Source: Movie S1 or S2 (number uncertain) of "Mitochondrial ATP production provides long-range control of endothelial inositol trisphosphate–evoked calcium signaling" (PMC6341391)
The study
The authors image calcium in the endothelial cells lining small mesenteric arteries of adult male Sprague-Dawley rats. The arteries are cut open and pinned endothelial side up. The authors ask where calcium signals begin and whether mitochondria influence them.

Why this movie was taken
It belongs to the basic description of calcium in endothelium with no drug or mechanical stimulus. Cells were loaded with the dye Cal-520, which brightens when cytosolic calcium rises, and filmed by wide-field fluorescence at room temperature (20 images per second, x100 objective) for about 1 min. The film is a single-panel 3D surface plot, not an ordinary microscope view. The long strip is probably the area of one endothelial cell; height and colour most likely both show the calcium signal. The printed clock runs from 0.00 to 59.40 s; many frames are repeats, with a new image about every 0.15 s. No scale bar or colour key is visible in the frames supplied.

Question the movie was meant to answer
Does calcium change in unstimulated endothelium over about a minute, and if so where, how often, how strongly and how widely?

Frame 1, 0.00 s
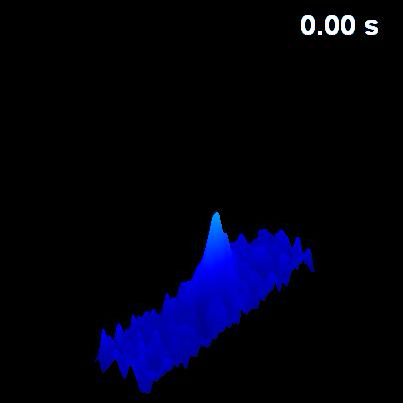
The endothelial cell lining a small mesenteric artery uses cytosolic calcium to tell the underlying muscle when to relax: calcium activates nitric oxide synthase and calcium-gated potassium channels. At rest, pumps hold cytosolic calcium near 100 nM while the endoplasmic reticulum stores far more. In other work on endothelium, clustered IP3 receptors release that store in brief local puffs, and calcium makes neighbouring receptors open, so a puff can grow into a wave. Entry through plasma-membrane channels such as TRPV4 can also produce local signals. Diffusion, buffers and pumps then end the rise, and mitochondria beside release sites may take up calcium and tune the feedback. This recording asks what the endothelium does with no drug or mechanical stimulus.

Already at the first image, the endothelium is not uniformly quiet. Cal-520 reports one narrow calcium elevation about midway along the strip, near one long edge, with shoulders sloping into its surroundings as expected if calcium spreads from a small source. A wider view of the same minute shows several long cell bodies inside this strip, so its ends probably belong to neighbouring cells and not to the active one. They sit near baseline, with small ripples that are probably mostly camera noise. The elevation is probably an IP3-receptor event, since spontaneous release in this tissue is also seen in calcium-free solution [PMC6891240], but a single frame cannot exclude channel entry or show whether it is rising or falling.

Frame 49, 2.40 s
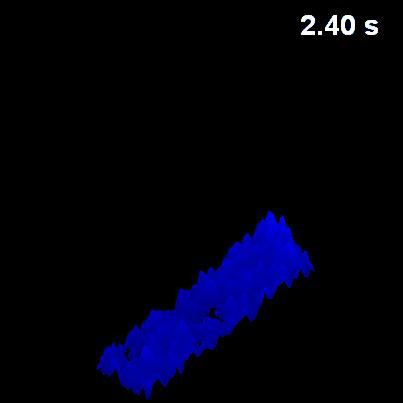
The cell ends this calcium event where it began: release or entry has stopped or slowed enough for removal to win. The Cal-520 elevation grows very slightly to 0.1 s, then shrinks in place, losing roughly half its height by about 0.4 s, leaving a small remnant at 0.8 s and only a low, broad shoulder at 1.2 s, and merging with baseline by about 1.6 s. The earlier uncertainty is therefore settled: the first image caught the event almost at its peak.

No crest travels along the strip, so this source did not recruit enough neighbouring sites to start a wave. The channels probably closed while calcium diffused away, bound buffers and was pumped into the endoplasmic reticulum or out of the cell. The decay fits a local IP3-receptor puff but does not exclude channel entry or reveal mitochondrial uptake.

By 2.4 s one end of the strip is rising above its usual noise. A wider view of the same minute shows why: a neighbouring cell just beyond that end has begun a very large calcium rise at about 1.4 s. The small gaps are probably where the signal dips below the plotted floor, not places without calcium.

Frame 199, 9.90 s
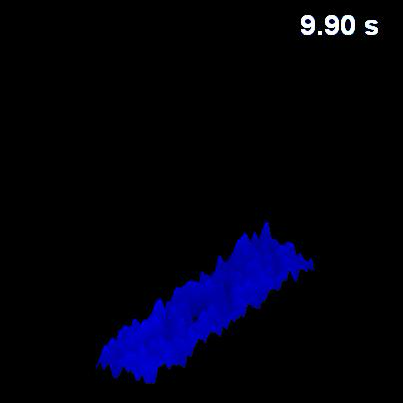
A neighbouring cell, not this active region, is the likely source of the next calcium signal in the strip. The Cal-520 signal at one end sharpens into a narrow peak at 2.8 to 3.2 s, about as tall as the first event, then broadens and sinks through 3.6 and 4.9 s and reaches the usual noise level by about 7 s. In a wider view of the same minute, a cell just past that end more than doubles its fluorescence, peaking near 2.7 s, and the rise becomes steadily smaller farther into the strip.

That gradient and shared timing suggest mainly out-of-focus light spilling from the neighbour, which wide-field imaging does not reject. Some calcium or IP3 passing through gap junctions is possible, but no crest moves inward, so there is no sign of an intercellular wave. By 9.9 s only ripples of noise size remain.

The original release site stays quiet, as does the middle of the strip, perhaps because channels are recovering or because opening is simply infrequent at rest.

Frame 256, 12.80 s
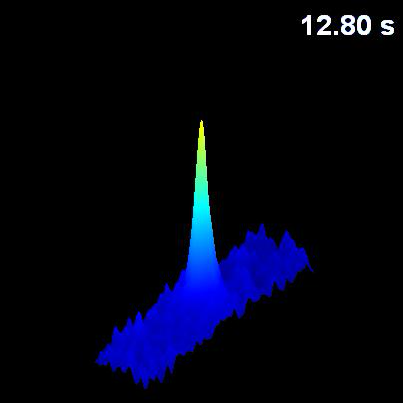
The endothelium fires again with no stimulus, and the source is about midway along the strip but not at the first event's site. The new peak lies nearer the strip's midline, whereas the first lay near one long edge and farther along. Cytosolic calcium here stays at baseline through 12.3 s, with only noise-sized ripples and no visible ramp, yet by 12.8 s Cal-520 reports a tall, narrow peak, nearly three times as high as the first event. The rise therefore took less than about half a second, as expected if a few channels open by chance and their calcium rapidly opens neighbours in the same cluster. The steep sides flaring into a broader base suggest calcium spreading from a small source, while both ends of the strip remain quiet.

Two sites so near one another point to a calcium-excitable region holding several clusters, probably IP3 receptors driven by resting IP3 levels, though plasma-membrane channels could also open there. The signal at one end had faded seconds before, so it probably did not trigger this event. Whether this peak spreads or collapses in place is not yet visible.

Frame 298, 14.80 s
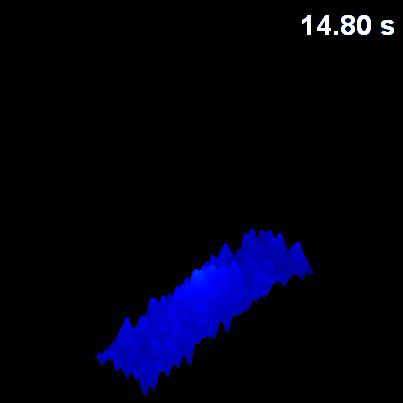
The cell again confines the event and clears it in place, so the question left open at 12.8 s is answered: this source did not start a wave. The Cal-520 peak is already lower at 13.1 s, loses about half its height by roughly 13.5 s, and leaves only a low, broad mound by 14.5 to 14.8 s. As it falls, its crest blunts and its upper flanks widen, as expected when release stops and calcium, partly carried by mobile buffers and dye, diffuses outward while pumps remove it.

A shoulder a short way along the cell reaches its high at about 13.1 s, some 0.2 to 0.3 s after the main peak, and fades more slowly. A neighbouring channel cluster may have opened briefly, but a delay of this size could also be calcium diffusing from the main site. Both ends of the strip stay at noise level.

The slight central elevation at 14.8 s suggests that clearance is nearly complete. IP3-receptor release remains likely, but the decay cannot separate mitochondrial uptake from the other removal routes.

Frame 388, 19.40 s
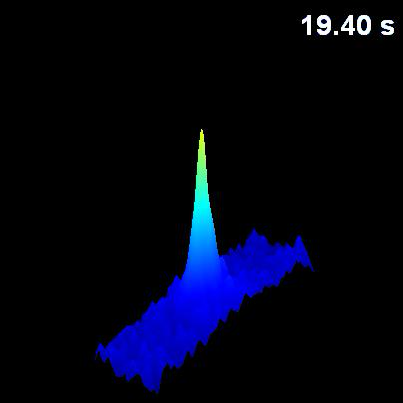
The active region now shows itself as at least three separate release sites. After the residual central mound clears by 15.6 s, Cal-520 reports a small peak near one long edge, clear by 16.4 s, at the place where the very first event occurred. The main site then joins weakly, peaking at 16.8 s, and a third site toward the opposite long edge appears at about the same moment. The main site shrinks first, while the third persists through 17.8 s and leaves a narrow remnant at 18.6 s. The two edge sites are thin streaks along the strip in a wider view, so they may lie at the active cell's borders or in adjoining cells.

Then the main site fires strongly, from about 19.0 s to a tall, narrow peak at 19.4 s, with both ends of the strip quiet. Weak and strong events at one place probably reflect different numbers of IP3 receptors opening together. A large release under 3 s after a small one argues against a long obligatory recovery, at least after weak events. Calcium from the edge sites may have primed the main site, but the order could also be chance.

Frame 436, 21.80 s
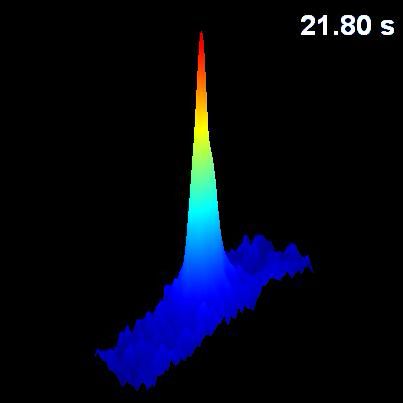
The cell's central sites are now firing in a run, and the main site releases far more calcium than it did moments ago. The 19.4 s event collapses in place, losing over a third of its height by 19.8 s. As it falls, a neighbouring site a short way along the cell, distinct from the two edge sites, stands out as a shoulder, then as a second crest. It sinks more slowly than the main site and is the slightly taller of the two by 20.6 s. Diffusion from the main site alone should not leave the neighbour higher, so some release of its own is likely, although slower removal there would look similar.

Before calcium is fully cleared, the main site reopens. Cal-520 reports a narrow peak by 21.4 s, which by 21.8 s is over one and a half times as tall as at 19.4 s. Strong release can therefore follow strong release within about 2 s, so neither channel inactivation nor local store depletion was limiting here. Residual calcium probably sensitised the IP3 receptors and let more open together, though channel entry remains possible. Even this release leaves both ends of the strip quiet, with no wave so far.

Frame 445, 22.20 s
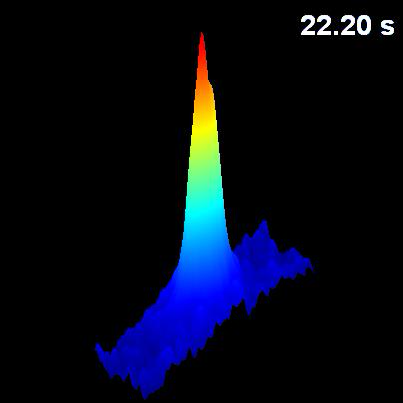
The main release site now sustains its output while its neighbour joins in, so calcium is rising over a wider stretch of the cell's active region. From 21.8 to 22.2 s the main Cal-520 peak keeps almost the same height, whereas the 19.4 s event had lost much of its height in a similar time. Channels there are therefore probably still open, with supply roughly matching diffusion and removal.

Meanwhile the shoulder on the neighbour's side climbs steadily from about half to nearly four fifths of the main peak's height. Diffusion alone should produce a smooth slope, so a distinct, growing shoulder points to release at the neighbouring site, probably because calcium from the main site opened its IP3 receptors. Coincident opening remains possible.

The base also broadens in both directions, as expected when calcium spreads outward. The small crest toward the far end is barely above noise, so there is still no wave travelling along the cell.

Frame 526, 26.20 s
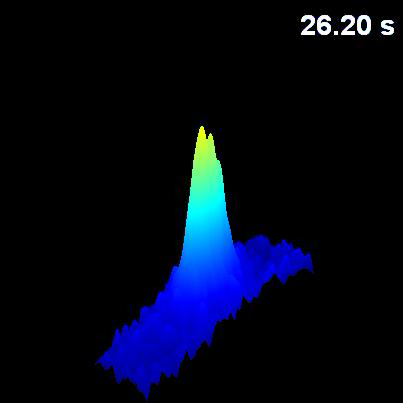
The cell has moved from separate brief events to sustained local release, with neighbouring sites feeding one calcium hotspot for over four seconds. Earlier peaks halved within about half a second once supply stopped, yet here Cal-520 never falls below a little under 60% of its maximum. Channels must therefore keep opening or reopening.

The main site does so in bursts: after its high near 22 s it peaks again at 23.5 s, the highest level so far, and at 25.3 s, with troughs near 23.1 and 24.7 s. The two sites trade dominance, the neighbour being taller at 22.9 s and marginally so in the second trough, because it changes less. Both are lower by 26.2 s. IP3-receptor clusters probably re-excite one another through shared calcium while the store refills locally. Such persistence also makes repeated plasma-membrane channel entry a serious alternative.

At 23.5 s the half-height core covers about a fifth of the strip's length and a faint skirt about two fifths, so calcium probably rises through much of this cell. A new shoulder beyond the neighbour at 26.2 s may be a further site, though one frame cannot establish it. The strip's ends, over other cells, remain near baseline, so no wave has spread into them.

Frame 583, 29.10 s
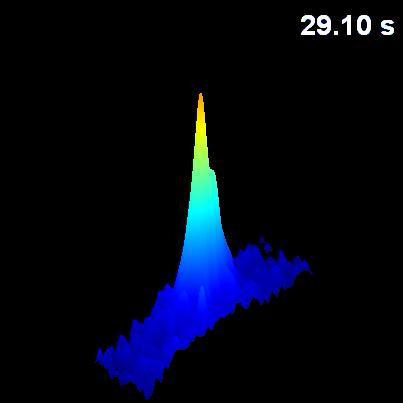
The cell's hotspot now pulses on top of a raised level of calcium, and the main site supplies most of the pulses. Both crests sink together until 27.2 s, then within about half a second the main site's Cal-520 peak roughly doubles, to a high at 27.7 s. It falls to a blunt, twin-topped mound by 28.6 s and surges again by 29.1 s. The neighbour changes much less, so the main site is probably reopening repeatedly while calcium from both sites maintains the level between pulses.

The main site has now peaked five times in this run, at intervals of roughly 1.4 to 2.4 s. That is repetitive but too uneven and too short a series to call a fixed rhythm. Fast calcium activation followed by slower inhibition of IP3 receptors could produce such cycling, as could repeated channel entry.

The troughs fall to about half the 27.7 s peak, deeper than earlier in the run. The possible further site merges into the neighbour's crest and remains unconfirmed. A small bump at the hotspot's foot lies at the rim of a very bright cell body in a wider view, and it does not follow the pulses, so it is probably that body shifting slightly and not calcium release. The ends of the strip still show no wave.

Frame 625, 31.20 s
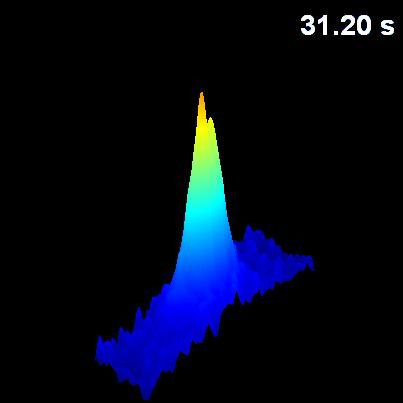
The cell's two release sites keep pulsing but now sustain a higher level between pulses. The main site's Cal-520 peak falls by about two fifths from 29.1 to 29.8 s, while the neighbour falls proportionately less. The main site then nearly doubles by 30.2 s, exceeding its 29.1 s level. The neighbour rises too but lags, reaching its high at about 30.5 s, after which both crests stay high through 31.2 s.

That order, also seen near 22 s, supports calcium from the main site opening the neighbour's channels, probably IP3 receptors. Spillover from the main site may contribute, but the neighbour nearly keeps its height as the main peak dips at 30.8 to 31.0 s, so it is probably releasing calcium itself. The shallower trough suggests mutual re-excitation is outpacing inhibition and store depletion, though channel entry could also sustain supply.

The small bump at the foot stays in place without following these changes until the broader base hides it, which again fits the rim of the bright body. The ends of the strip remain quiet.

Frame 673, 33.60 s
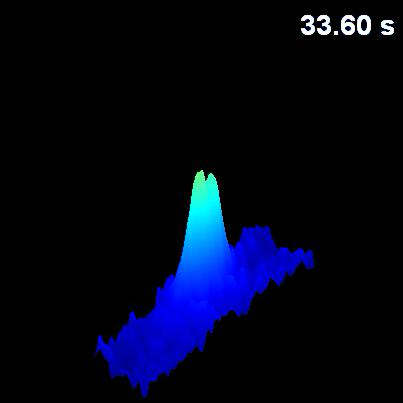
The cell drives its main site to one more strong release, then supply from both sites wanes. The main Cal-520 peak rises by about a third between 31.2 and 31.6 s, while the neighbour gains less and stays high until about 32.0 s. Both crests then sink together, and by 33.6 s the main peak has lost over half its height and its sharp tip has blunted level with the neighbour, as expected when a point source weakens and diffusion evens out the calcium.

This fall takes nearly 2 s, whereas earlier isolated events halved in about half a second. Channels therefore probably close progressively, or reopen less often, rather than all at once. Calcium inhibition of IP3 receptors or a draining local store could now be overtaking the re-excitation I inferred at 31.2 s. Loaded buffers, saturated pumps or dwindling channel entry could also slow the decline, and mitochondrial handling cannot be separated. Even this surge triggers no wave.

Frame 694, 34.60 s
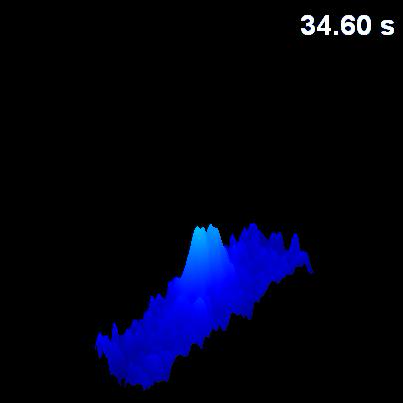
The cell is now shutting down supply at both release sites together, and removal is winning faster than before. The paired Cal-520 crests lose about a fifth to a quarter of their height between 33.6 and 34.1 s, then roughly another two fifths by 34.6 s. Simple clearance after supply stops should be fastest at first and then slow, so this acceleration suggests that channels were still opening until about 34.1 s and then mostly closed. The later rate approaches that of the earlier isolated events, which weakens my suggestion that loaded buffers or saturated pumps slowed the decline.

The two crests stay nearly level as they sink, so neither site is clearly re-exciting the other. IP3-receptor inhibition or local store depletion could end the run, as could loss of channel entry.

The small bump at the hotspot's foot is visible again and keeps its height while the main signal falls, as a fixed bright rim would. The ends of the strip remain near noise level, with no wave.

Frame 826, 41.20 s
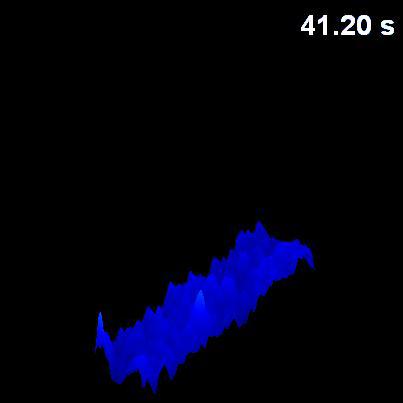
The cell ends its long run of release, then reverts to a separate, brief event at the main site. The paired Cal-520 crests shrink unequally: the main site is nearly gone by 35.8 s while the neighbour keeps a narrow peak, so the two sites do not shut down strictly together as I inferred at 34.6 s. Little remains by 36.8 s.

After near-baseline calcium at 38.0 s, the main site refires to a peak at 38.6 s, well above its 34.6 s height but only about a third of the run's tallest peaks. It has half gone by 39.0 s and clears by about 39.5 s. The store was therefore not lastingly emptied; IP3-receptor inhibition or partial depletion probably recovered within seconds, although channel entry remains possible.

The small peak at the hotspot's foot stands out at 41.2 s mainly because the hotspot is quiet. A thin spike at one end of the strip has also been growing slowly since about 35 s. In a wider view both lie on the rims of very bright cell bodies, and neither behaves like a calcium transient, so slight tissue movement is the likelier cause. No wave is visible.

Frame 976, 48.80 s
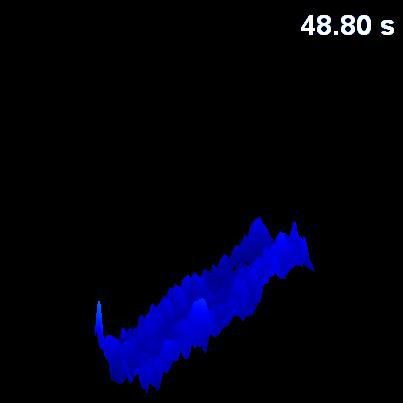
The cell's main hotspot and its neighbour stay silent throughout this stretch. No image between about 39.5 and 48.8 s shows a peak above the noise there, so even brief events of the usual size are unlikely to have been missed. Store depletion, IP3-receptor inhibition or simply infrequent opening could explain the pause.

The small Cal-520 peak at the hotspot's foot keeps its place and much of its height from 41.2 to 48.8 s, its tip varying between single, split and blunt. Continued low-level channel opening could in principle balance removal, but the peak sits on the rim of a very bright cell body and its brightness has crept up over the film, so a slight shift of tissue or focus fits better. The thin end spike sits on the rim of another bright body and also changes only slowly, which fits the same cause.

The opposite end looks slightly higher by 48.8 s, a slow drift of a few percent at most and not an event. No wave is visible.

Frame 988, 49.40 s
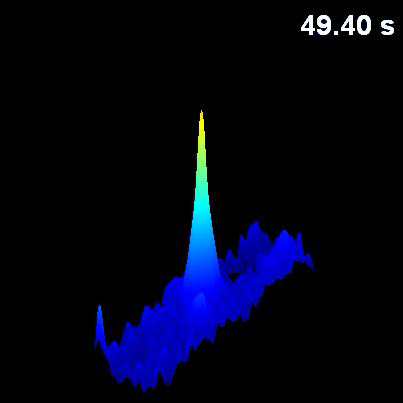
The cell's main hotspot breaks its silence with an abrupt, local release. Calcium there is still at baseline at 49.0 s, Cal-520 reports a small narrow peak at 49.2 s, and by 49.4 s that peak is several times taller. This tightens the rise time to about 0.4 s or less. A few channels probably opened first and their calcium recruited the rest of the cluster, as IP3 receptors do, though two samples of one smooth rise, or channel entry, would look similar.

After roughly nine seconds without a detected event, such strong release shows that the pause was not lasting depletion or damage. Recovery from inhibition, store refilling or chance opening could set its length.

The peak is single and steep-sided, so the neighbouring site has not visibly joined. The small peak at the hotspot's foot neither grows beforehand nor changes much now, giving no sign that it triggered the release and keeping fixed dye plausible. Both ends stay at noise level.

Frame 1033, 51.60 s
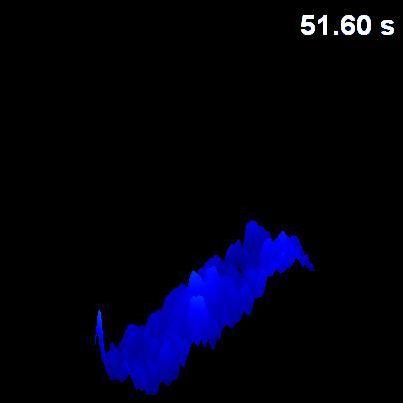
The cell's main site releases a little longer and recruits its neighbour, but the pair then falls silent instead of starting another run. The main Cal-520 peak grows by about a quarter to 49.7 s, then loses nearly half its height by 50.1 s, so most channels probably closed soon after the peak. The neighbour is only a faint shoulder at 49.7 s, but becomes a distinct crest by 50.5 s, equals the main site at 50.8 s and is slightly taller at 51.2 s. This slower fall suggests later or longer release there, repeating the main-then-neighbour order and supporting calcium-triggered opening of IP3 receptors, though spillover or channel entry could contribute.

By 51.6 s only low remnants are left. Recruiting the neighbour is therefore not enough to sustain release; inhibition, or less IP3 or stored calcium than before, may explain the difference.

The small peak at the hotspot's foot barely responds to this nearby surge, which favours fixed dye over a calcium-sensitive release site. A spike near the far end at 51.2 s is absent from the next sample, so it may be noise. No wave is visible.

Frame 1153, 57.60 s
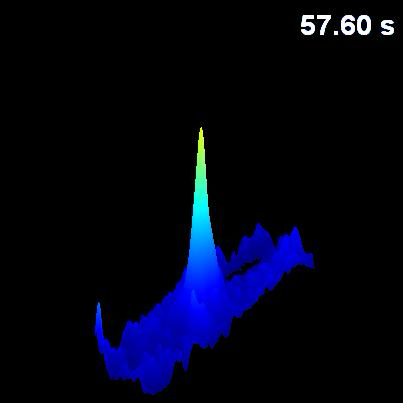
The cell's hotspot rests for several seconds, then produces another strong, confined release. The remnants at 51.6 s have cleared by 52.6 s, and the hotspot stays near baseline through 57.1 s, with no visible build-up. By 57.6 s Cal-520 reports a tall, narrow peak, so the cell went from rest to strong release in about half a second, as expected if chance openings recruit a recovered cluster of IP3 receptors; channel entry remains possible.

The peak lies at or close to the main site, with no separate neighbouring crest yet, and its half-height core stays small, so diffusion, buffering and removal are keeping the elevation local and there is no wave. The gap in the surface farther along the strip is not part of that steep fall: it lies over another cell body that had already dimmed by a few percent before the event, through drift or slightly lower resting calcium.

The small peak at the hotspot's foot persists through both rest and release, again favouring a fixed bright structure. Whether this event ends quickly or becomes a run is not yet visible.

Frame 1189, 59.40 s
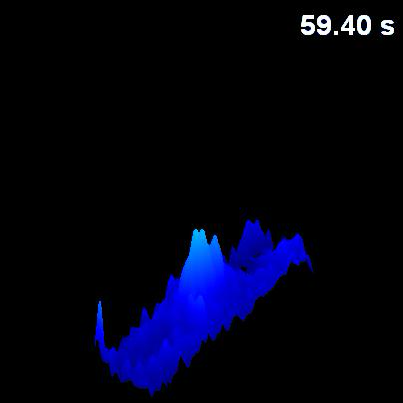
The cell's main site briefly strengthens its release and its neighbour joins, then supply falls, so this looks like another short paired event, not a new run. The main Cal-520 peak grows by about a fifth to 57.9 s, then halves by about 58.5 s. The neighbour is a bulge at 57.9 s and a separate crest by 58.5 s. Because it sinks more slowly, it matches the main site by about 59 s. This repeats the order seen near 50 s, supporting calcium-triggered opening of neighbouring IP3 receptors, though spillover or channel entry could contribute.

The decline flattens after 59.1 s, leaving roughly a quarter of the maximum at 59.4 s. Slow clearance or weak continued release could explain this, and the film ends before either is settled.

Over the minute, then, the unstimulated cell releases calcium irregularly and with variable strength, mainly from two adjoining sites. No wave appears in the moments sampled, and mitochondrial influence cannot be judged here.

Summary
The endothelial cell keeps cytosolic calcium low with pumps and lets it rise briefly where channels open. In this tissue spontaneous release is also seen in calcium-free solution and attributed to IP3 receptors [PMC6891240]; channel entry could give similar signals. Here, Cal-520 shows unstimulated endothelium signalling mainly from two adjoining mid-strip sites, probably in one cell, although a wider view of the same minute shows that the strip spans several cells. An event already under way at 0 s cleared by about 1.6 s; it came from a third site, near one long edge. A neighbouring cell's large rise then lit one end of the strip at about 3 s. The main site fired at 12.8 s, small peaks at the edge site, the main site and a fourth site toward the opposite edge followed at 16 to 18 s, and stronger releases came at 19.4 and 21.4 s. The last began a run of overlapping releases from both central sites until about 36 s, in which the main site peaked seven times, 1.2 to 2.4 s apart, highest at 23.5 s. After one event at 38.6 s and nearly ten silent seconds, short paired events began near 49 and 57 s; the last was unfinished at 59.4 s. No travelling wave appeared.

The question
The movie answers this largely for one small region. Calcium clearly changes without added stimulus, mostly at two neighbouring sites (19.40, 29.10 and 59.40 s), against near-baseline signal there at 48.80 s. Timing is irregular: at the main site, five separate events plus a roughly 15 s run. Strength varies about fourfold in plotted height, from 16.8 s to 23.5 s. At 23.5 s the half-height core covers about a fifth of the strip's length and a faint skirt about two fifths. In the wider view several other cells fire strongly, at times unrelated to this hotspot, so the activity is cell by cell and not a shared response. Without a labelled scale or key, neither micrometres nor calcium concentration can be given, and neither the channel type nor mitochondrial influence is shown.

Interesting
First, the neighbour often rises a few tenths of a second after the main site (near 22, 30, 50 and 58 s) and then outlasts it. Calcium from one site may open the other, but plain diffusion could give much of that delay; moderately confident that both sites release. Local IP3 uncaging at each site, with and without a slow calcium buffer, would test this.

Second, the cell switches from single events to a long run of repeated pulses, then back. Local IP3, store content or receptor inhibition may drift; the switch is clear, its cause a guess. Imaging store and cytosolic calcium together, while blocking IP3 receptors or removing external calcium, could separate these.

Third, the small foot peak and the end spike grow slowly through the film, ignore the nearby surges and lie on the rims of very bright cell bodies. Slight tissue or focus shift is the likely explanation, so neither should be counted as release without a calcium-insensitive dye as control; fairly confident.

